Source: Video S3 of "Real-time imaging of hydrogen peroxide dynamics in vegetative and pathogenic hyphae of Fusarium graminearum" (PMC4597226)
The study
The authors express the hydrogen peroxide (H2O2) sensor HyPer-2 in the cytosol of the wheat-infecting fungus Fusarium graminearum and follow the sensor during stress, growth and infection.

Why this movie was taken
To follow the sensor and the nuclei together in a growing, untreated hypha. The strain carries HyPer-2 and histone H1 tagged with mCherry. Top panel: grey transmitted-light-type image of a hypha with H1-mCherry (nuclei) in red. Middle panel: ratio image of HyPer-2 (emission excited at 488 nm divided by that excited at 405 nm) in false colour; a higher ratio means a more oxidised sensor, i.e. more H2O2. No colour key is shown; blue-low to red-high is likely but not stated. The bottom is a printed caption. Confocal microscopy in a flow chamber; 10 frames, one every 30 s, printed clock 00:00:00 to 00:04:30 (h:min:s). Channels were taken in sequence, about 10 s each. No scale bar.

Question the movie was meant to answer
What do the nuclei do over this time, and does the HyPer-2 ratio change, in time or place, in relation to them?

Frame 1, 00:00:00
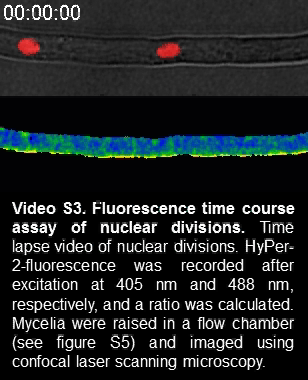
This hypha is a walled tube of cytoplasm shared by several nuclei, of which two lie in view, far apart. The paper's tip-growth movie shows the same stretch with the growing apex ahead of the second nucleus, so the first nucleus is the one farther from the tip. Histone H1-mCherry binds chromatin, so it reports nuclear shape and position. HyPer-2 sits in the cytosol: H2O2 oxidises a cysteine pair in its OxyR domain and raises the 488/405 ratio, and cellular thiol systems reduce it again. The ratio therefore reflects a balance of oxidation and reduction, and HyPer sensors also respond to pH. In filamentous fungi, mitosis can be completed within minutes, and the spindle usually forms inside a largely persistent nuclear envelope. The experiment asks whether dividing nuclei are accompanied by a change in cytosolic H2O2.

For now, both nuclei are single, compact ovals with no sign of separating chromatin, which fits interphase or a stage before anaphase; the evenly bright H1 signal cannot distinguish these. The HyPer-2 ratio lies toward the low end of this movie's display, with patchy variation along the hypha and no distinct rise or fall around either nucleus. The same hypha is shown on a different scale in the tip-growth movie, so only changes can be read, not how reduced the cytosol is. The high-ratio rim follows only one side wall, so it is probably an edge effect of slightly misaligned, sequentially recorded channels rather than H2O2 made at the membrane. This frame is the baseline for both nuclei.

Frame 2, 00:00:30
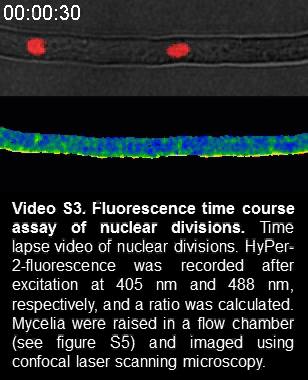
Both nuclei are carried along the hypha toward the growing tip, the first by about a third of its length and the second by about two fifths in 30 s, while the bends in the wall stay put, so the nuclei move inside the tube. In the paper's tip-growth movie of this hypha the apex advances by about the same distance per frame, so the nuclei are keeping pace with growth. Their similar steps, with spacing almost unchanged, fit cytoplasm moving forward in bulk as the tip extends, probably driven by pressure differences along the hypha. Motors pulling nuclei along microtubules, as known from other filamentous fungi, could also contribute. The surrounding granules have rearranged too, but cannot be matched well enough between frames to decide.

The first nucleus has become slightly shorter and rounder, whereas its neighbour remains oval. This could be rotation, deformation during transport or early chromatin condensation; H1 shows no separating chromatin in either nucleus.

HyPer-2 stays low and patchy overall. A small higher-ratio spot overlies the first nucleus and is now the strongest patch in the interior of the hypha; a weaker one was there before. It could be local oxidation, a pH difference or an effect of the nucleus moving between the two excitations, and one nucleus in one frame cannot decide.

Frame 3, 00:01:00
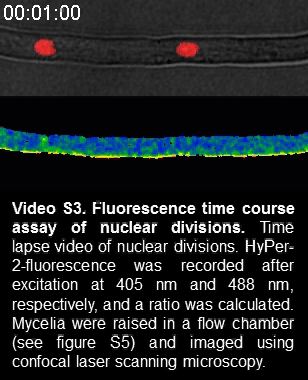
Both nuclei keep riding along the hypha at a steady pace, again advancing by about two fifths of a nuclear length toward the tip with their spacing almost unchanged. Two matching steps in a row strengthen the case for bulk cytoplasmic movement, although similar motor-driven transport is not excluded.

The first nucleus is slightly longer and more irregular again, while its neighbour has become rounder. Such back-and-forth changes fit rotation or deformation during transport better than progressive chromatin condensation; H1 shows no separating chromatin, so neither nucleus is visibly dividing.

The higher-ratio HyPer-2 spot has advanced with the first nucleus and still overlies it. It could mark local oxidation or a pH difference. However, a moving nucleus that excludes the cytosolic sensor could also distort a ratio made from sequential images. The second nucleus has no such spot; the ratio over it is slightly lower than in the cytosol around it, so the two nuclei do not share a redox signature. The rest of the cytosol stays low and patchy.

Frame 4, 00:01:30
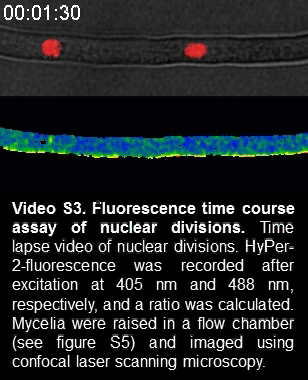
The cytoplasm keeps carrying both nuclei the same way along the hypha, each by about a third of its length, and their spacing barely changes. The flow is therefore still steady, perhaps slightly slower for the first nucleus. That nucleus is rounder again with a ragged edge, while its neighbour has become slightly more elongated. These shapes alternate rather than progress, and H1-mCherry stays in one mass in each, so there is still no visible mitosis.

The high-ratio HyPer-2 spot again keeps up with the first nucleus and overlies its middle, but now a small patch with no usable ratio lies over the trailing edge of the same nucleus. This pairing along the direction of travel weakens the case for local H2O2. A sensor-poor body, perhaps the nucleus itself or a vacuole, that shifts between the two excitations could raise the ratio on one side and lower it on the other. In the tip-growth movie, where the same frames are displayed differently, the spot does not stand out, which also argues for an imaging effect. A genuine redox or pH difference remains possible, but the second nucleus lacks a matching spot and the wider cytosol shows no clear change.

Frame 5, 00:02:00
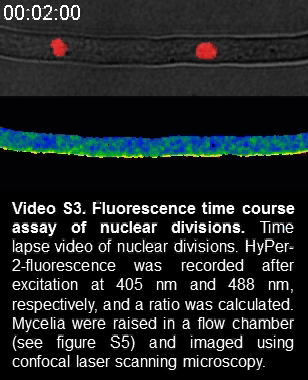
The two nuclei no longer move quite in step. Both still travel the same way, but the first advances by roughly a third of its length and its neighbour by about half, so their spacing widens slightly. Bulk flow can still carry both, but the difference hints at local drag or at microtubule motors acting on individual nuclei; part of it may simply come from the first nucleus changing shape.

That nucleus is now smaller in outline by about a quarter, notched and tilted across the hypha, while its neighbour is broad and rounded. The compact, irregular chromatin could be early mitotic condensation, but a rotating or squeezed interphase nucleus could look the same. H1-mCherry shows no separated masses, so division is not established.

The high-ratio HyPer-2 spot has faded into the general patchiness and the gap at the nucleus's trailing edge has closed with it, which supports a motion artefact over a lasting H2O2 source on the nucleus. The cytosol remains low and patchy, with no rise accompanying the shape change.

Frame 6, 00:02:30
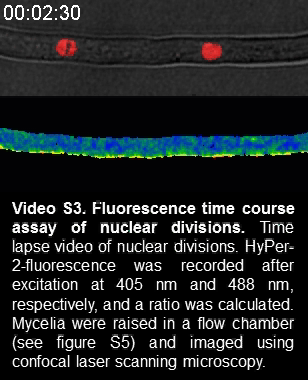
The first nucleus may now be starting to divide. Its H1-mCherry signal has broadened from the small, notched mass of 30 s ago into a rounder outline, split by a narrow gap across the hypha, with a larger trailing part and a thinner leading one still apparently joined at the edges. Compaction followed by a split would fit condensed chromatin entering early anaphase, with spindle forces pulling the sets apart along the hypha. A nucleolus or other chromatin-poor region turned into view could look similar, so lasting separation is the test. Its neighbour remains a single rounded mass, so the two are not visibly synchronous.

Both nuclei still travel the same way, but the first now moves further and the spacing closes again. The earlier widening therefore probably reflected shape change or jitter, and is weak evidence for individual motors.

The former bright HyPer-2 spot has not returned. Over the split nucleus the ratio has instead dropped slightly below that of the cytosol around it, and it is low over the neighbour too. No H2O2 rise accompanies this step; a small dip could reflect a sensor-poor nucleus, pH or less oxidation.

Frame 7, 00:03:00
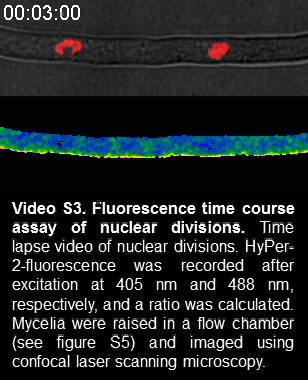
The first nucleus is probably in anaphase, with its two chromatin sets pulled apart along the hypha but still bridged. The narrow gap of 30 s ago has opened into a hollow, and H1-mCherry now forms an arch joined along one side and open toward the other wall. The nucleus has lengthened by about a third: its leading end advanced while its trailing end stayed put or slipped back slightly. Plain drift would move both ends together, so spindle elongation is a likely cause. A stretched nucleus bent around its nucleolus could still look like this until the halves separate.

Its neighbour keeps moving forward by about a third of its length and turns from round to a tilted oval, still one mass. The spacing widens again, so the two nuclei are not simply carried as one.

HyPer-2 is slightly lower over both nuclei than in the cytosol around them. Small gaps without usable ratio lie within this low area, over the trailing half of the first nucleus and at the trailing edge of the second. This fits nuclei that hold little sensor, although a real local fall in ratio is possible; no H2O2 rise accompanies the opening chromatin.

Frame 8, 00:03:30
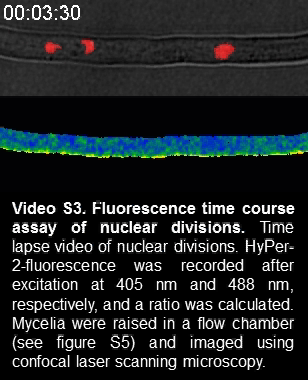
The first nucleus has divided its chromatin: H1-mCherry now forms two separate masses with a clear gap between them, so the arch seen 30 s ago was a nucleus in anaphase rather than one merely bent around its nucleolus. The sets roughly doubled their distance in this interval, the leading one moving forward while the trailing one moved back against the drift. Streaming cannot push sisters in opposite directions, so spindle elongation (anaphase B), perhaps aided by astral microtubules pulling on the poles, is the likely driver. The trailing set tapers toward its sister and the leading crescent has an arm pointing back, as expected if chromosome arms, or late-segregating regions such as rDNA, lag behind.

The neighbouring nucleus drifts forward by about a quarter of its length as one broad mass, so mitosis is not visibly synchronous between these two nuclei.

HyPer-2 stays low and patchy around and between the sisters, and the earlier gaps and dip at the dividing nucleus have gone, while the undivided neighbour still lies in a slightly lower-ratio patch. Even this fast separation brings no detectable cytosolic H2O2 rise.

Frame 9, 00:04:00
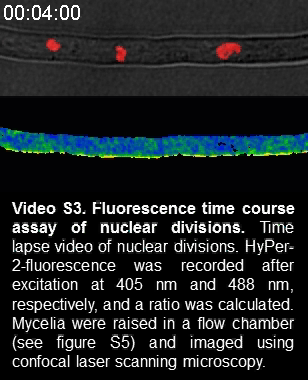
The daughter chromatin sets are now driven far apart, in late anaphase or telophase. Their separation has nearly doubled again, almost entirely because the leading set shot toward the hyphal tip by more than a hyphal width while its sister stayed nearly still. The neighbouring nucleus advanced by only about a fifth of its length, so bulk flow cannot explain the leap. Continued spindle elongation, or astral microtubules and dynein pulling on the leading pole, probably does. Both sets have drawn in their trailing chromatin and become compact, as expected once the arms have caught up.

The neighbour has lengthened and its H1-mCherry signal has opened into an arch with a hollow, much like the first nucleus a minute ago. It is probably entering anaphase, so the two nuclei may be dividing with a short lag, like the parasynchronous nuclei known from Aspergillus nidulans [PMC6095493].

HyPer-2 stays low between the sisters. Over the neighbour the ratio is clearly below that of the cytosol around it, with small gaps without usable ratio over its trailing chromatin and in the mouth of its hollow, as at the first nucleus's arch stage. A dip at the same stage in both is suggestive, but a sensor-poor nucleus could cause it, and nothing here suggests an H2O2 rise.

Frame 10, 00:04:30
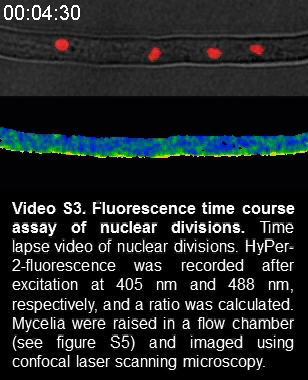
The neighbouring nucleus has now divided too, so two nuclei have become four. Its arch has resolved into two compact H1-mCherry masses, the leading one moving forward and the trailing one slipping back. That opposite motion again points to spindle elongation. It reached the arch and separated stages about a minute after the first nucleus, which supports a short mitotic lag, perhaps a cytoplasmic cell-cycle signal spreading toward the tip, though two nuclei cannot prove a wave.

The first pair keeps parting: its leading daughter again advances by more than a hyphal width, while its rounded sister resumes forward drift at about the pace nuclei had before division. Microtubule motors pulling the leading daughter are probable, since flow alone should carry both similarly. That daughter now lies closer to the neighbour's trailing daughter than to its own sister, so division and transport together fill the long gap between the two original nuclei.

HyPer-2 stays low and patchy. The ratio remains lowest at the neighbour's trailing daughter, and small gaps without usable ratio persist between the newly separated sisters, perhaps nucleolar remnants, vacuoles or channel delay. Across both divisions no sustained cytosolic rise tracks mitosis; the only local change is a small dip over the chromatin near the time it splits. Brief or intranuclear H2O2 changes could escape this sensor and sampling.

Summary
A Fusarium hypha is a shared tube of cytoplasm, so its nuclei can travel and divide without the cell dividing. H1-mCherry reports chromatin, while cytosolic HyPer-2 reports the balance between oxidation by H2O2 and cellular reduction, with some pH sensitivity. From 00:00 to 02:00, two single nuclei drifted toward the growing tip at about the pace of tip growth (apex visible in the paper's tip-growth movie of the same hypha), probably in advancing cytoplasm, perhaps helped by motors. A dark body near the wall moved more slowly, so the cytoplasm did not all move as one plug. The first nucleus showed a chromatin gap at 02:30, an arch at 03:00 and two separate masses at 03:30. Its sisters initially moved in opposite directions, which drift cannot explain and spindle elongation can. The leading daughter then raced ahead, leaving the sisters between three and four hyphal widths apart by 04:30, probably through microtubule-based pulling. The second nucleus formed an arch at 04:00 and had separated by 04:30, making four nuclei. The spindle, microtubules and motors are inferred, not labelled. Averaged along the hypha, HyPer-2 stayed flat and patchy throughout.

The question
The movie answers the nuclear part clearly: both nuclei drift, then each divides in two, about a minute apart (02:30 to 03:30 for the first, 04:00 to 04:30 for the second). It answers the H2O2 part only partly. No sustained HyPer-2 rise follows either division. A high-ratio spot overlay the first nucleus from 00:30 to 01:30, but had faded by 02:00, before its chromatin split, and the second nucleus had no match. The only change near mitosis goes the other way: the ratio dips slightly over the first nucleus at 02:30 to 03:00, and over the second from 01:00, most deeply at its arch stage at 04:00. Low sensor content in nuclei, pH or channel delay could cause this. The colour direction fits the paper's H2O2 movie, where the ratio display brightens after H2O2, but the scale differs between movies, so the absolute redox state cannot be read. Sequential channels and 30 s sampling leave small, brief or intranuclear changes undetected, and pH was not controlled. The tip-growth movie prints 25 s steps for these same frames, so all durations could be about a sixth shorter.

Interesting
First, the leading daughter of the first division travelled more than two hyphal widths between 03:30 and 04:30, toward the tip, while its sister moved little. Motors may pull the tip-facing spindle pole harder, spacing nuclei along the hypha. The asymmetry is clear, its cause unproven; label tubulin and dynein, then sever astral microtubules on one side by laser.

Second, the two nuclei divided about a minute apart, the one farther from the tip first. The tip-growth movie continues this order: the next nucleus ahead splits three frames after the second, while the two nearest the tip are still undivided at its end. A cytoplasmic cell-cycle signal may therefore spread toward the tip, as Aspergillus nidulans nuclei divide parasynchronously [PMC6095493]. Confidence is moderate that the order is real, from one hypha; time many hyphae and test whether the delay grows with distance.

Third, the ratio dips and sensor-poor gaps sit on the chromatin at the arch stage (03:00, 04:00) and between the second pair at 04:30, and small dark bodies lie beside or between sisters (03:30, 04:30). These could be nucleoplasm or nucleolar remnants that hold little sensor; a remnant left between daughters is known from Aspergillus nidulans [PMC3691152]. Similar dark bodies also lie away from any nucleus, so vacuoles or granules are as likely. Confidence is low; label a nucleolar protein and a vacuole marker, use a pH control sensor and record both excitations faster.

